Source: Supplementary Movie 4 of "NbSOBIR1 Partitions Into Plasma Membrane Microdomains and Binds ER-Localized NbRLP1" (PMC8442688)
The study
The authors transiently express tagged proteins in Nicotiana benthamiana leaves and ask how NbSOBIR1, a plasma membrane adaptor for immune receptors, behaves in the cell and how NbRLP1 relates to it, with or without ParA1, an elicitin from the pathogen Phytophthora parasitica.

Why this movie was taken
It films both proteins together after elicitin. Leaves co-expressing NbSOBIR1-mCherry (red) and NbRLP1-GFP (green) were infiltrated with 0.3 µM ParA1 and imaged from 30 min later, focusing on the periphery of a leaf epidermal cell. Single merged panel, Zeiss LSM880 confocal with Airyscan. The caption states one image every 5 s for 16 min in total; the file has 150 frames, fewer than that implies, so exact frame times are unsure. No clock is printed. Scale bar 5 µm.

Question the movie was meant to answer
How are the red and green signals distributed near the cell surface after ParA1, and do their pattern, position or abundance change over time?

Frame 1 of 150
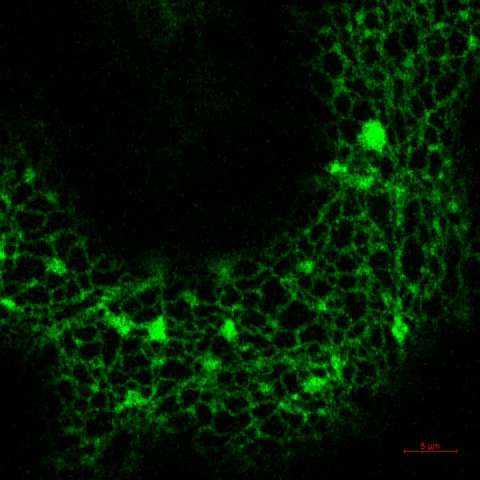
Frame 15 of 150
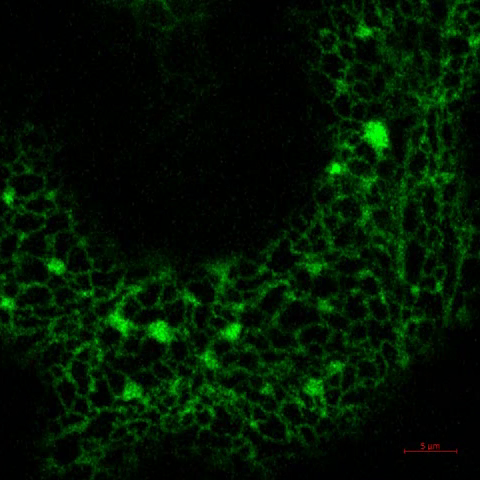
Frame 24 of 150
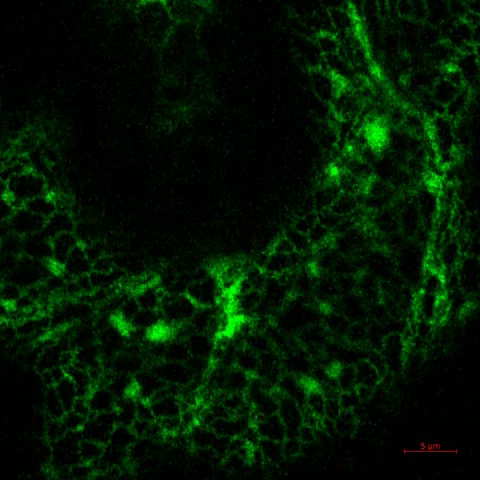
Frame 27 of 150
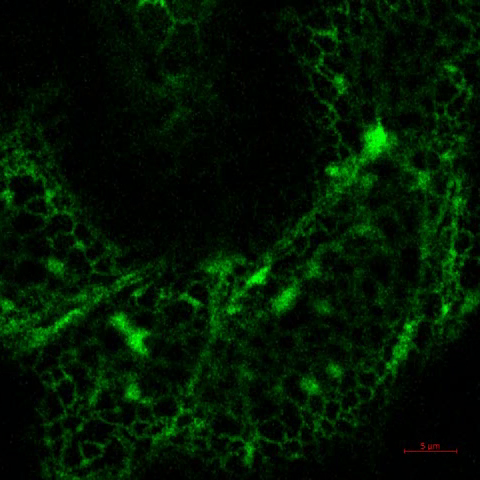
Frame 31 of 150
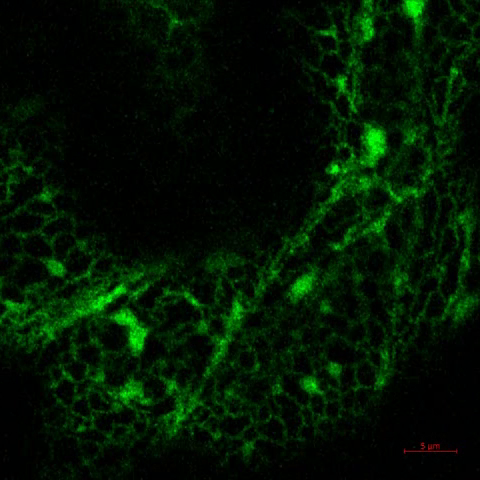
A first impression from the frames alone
A small body rich in both proteins stays at one spot for the whole recording. Seen: a compact NbRLP1 spot recurs at nearly the same place in most sampled frames of the first pass (1, 15, 18, 22, 35-50). It survives the curved bundle and diagonal stream forming beside it. NbSOBIR1 is raised at the same place in frames 56-73, and again faintly at 94 and 100. In the merge (about 115-124) the spot looks richer in NbSOBIR1 relative to NbRLP1 than the large patch nearby. The notes treat fixed NbRLP1 patches and fixed NbSOBIR1 puncta separately and do not single out this shared site. Established: ER-plasma membrane contact sites can hold ER in place. Inference: an ER-held receptor and a surface adaptor could meet at such a stable site. A Golgi body or endosome held there, GFP bleed-through, or an autofluorescent plastid or debris could look the same.

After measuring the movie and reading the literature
One fixed spot glows in both protein channels
In one leaf cell treated with a pathogen protein, a spot about a micrometre wide stays put in all 50 time points and is bright in the channels of both tagged immune proteins, though green light leaking into the red channel could explain its red signal late in the film.

What could not be tested comes first: nothing here labels contact sites, Golgi or endosomes, and there is no single-label leak control. The finding rests on one spot in one cell.

The cortical ER of this cell, marked by NbRLP1-GFP, streams and rearranges, yet one knot at the inner rim of the right flank stays. The file shows 50 time points as green, red and merge, so the reader's three sets of frames are one recording. In 50 of 50 time points the spot is bright in both channels. It is about 0.9 µm wide, its green centre wanders by under 0.1 µm, and the two peaks coincide. The observation holds as a statement about channels.

Whether NbSOBIR1 is there throughout is less sure. Across the cell red follows green with a slope near 0.13 that barely changes while mCherry bleaches by half, which points to leak. Early in the film the spot is redder than this allows: red/green is 0.28 against a median of 0.13 for other bright ER objects, and the excess survives leaks of 0.13-0.15 in 24 of the first 25 frames. Later it depends on the leak assumed: 19 of the last 25 frames at 0.13, but 3 at 0.20. The late ratio also falls inside the range of other objects. In favour of real mCherry, a fit gives the spot a bleaching red part larger than in any of nine other patches.

The spot is not unique. Eleven red puncta persist in over 80% of frames here and 32 in Video 3, also ParA1; Videos 1 and 2, untreated, have none. With one cell per movie this shows no cause, but it agrees with the paper's report of larger, more static microdomains after ParA1 and the three circled in Fig. 6B. Of 23 static puncta left after leak correction, 13 sit on the greenest tenth of their surroundings and 4 on the darker half, in line with the paper's description of microdomains meeting ER.

The best account is a stationary ER knot overlapping a static microdomain, with leak adding to its red. Leak from a bright fixed ER patch alone, or a held organelle, remains possible. A contact site is plausible, since NbRLP1 overlaps SYT1 in a still and SYT1 marks stable ER spots in this plant, but it is inference. What is new beyond the paper is small: one place followed in both channels through the film. Leak controls, SYT1 or VAP27 with organelle markers, and more cells would decide it.

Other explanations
1. Green-to-red leak from one very bright, fixed ER patch, as the whole explanation: 25%. For: leak of 0.25-0.30 would remove the red; field slope constant during bleaching. Against: measured slope is 0.12-0.15 at the start; nine patches have red/green of 0.10-0.17 against 0.255 at the spot; its red excess falls 59.5 to 39.1 while green falls only 193 to 181. As a contributor it is very likely.
2. A held Golgi body, endosome or ER-retained body with both tags: 20%. For: round, about 1 µm. Against: fixed to about 0.1 µm while streams form beside it, unlike ordinary Golgi motility (established knowledge). No marker; not excluded.
3. Autofluorescent plastid or debris: 7%. For: fixed, both channels. Against: red fades roughly with cell mCherry, green hardly. Untransformed tissue not available.
4. Several bodies passing through: 3%. Against: continuous kymograph and same place in five epochs.
5. Cell-rim effect: minor. The spot is 13 px from the rim, but 17% of static red puncta lie within 15 px of it, as do 17% of all pixels. Plasmodesmata untested.

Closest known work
Nearest: PMC8442688 (source; passages and Methods opened). Same proteins, static ParA1-induced microdomains, ER association and proposed contact sites. What is left: the same place followed in both channels for 50 time points, at one spot.
PMC5100027 (passages opened): SYT1-GFP at stable spots on stationary ER tubules and cisternae in N. benthamiana, attached to the plasma membrane. Same kind of fixed spot; no immune receptor.
PMC6547045 (passages opened): FLS2-remorin BiFC complexes form stable puncta over moving ER and match SYT1; the authors attribute this to artificial tethering. Here there is no BiFC, but overexpressed partners might tether similarly (inference).
PMC5383397 and PMC6355705 (not opened; listings): receptor nanoclusters, and a contact-site review.

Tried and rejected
Three blocks as separate times: rejected. Fixed camera defect: unlikely, spot follows ER drift. Leak as whole cause: not rejected; unlikely at the measured 0.13, but 0.20 leaves 24/50 frames and 0.30 leaves 3/50. Uniqueness: rejected; sites such as (247,81), (209,21), (307,161) and (438,265) keep 82-98% dual persistence at leak 0.2 while this spot drops to 70%. Exclusive ER seating of static puncta: not so, 4 of 23 have green rank below 0.5. Rim enrichment: none. Video 2 as clean negative: weak, its red-on-green slope is 0.22-0.37 and its ER is different. ParA1 cause: two treated and two untreated movies, one cell each, too few to test. A check returned nothing and was replaced by; the fit script stopped at an extra tenth patch.

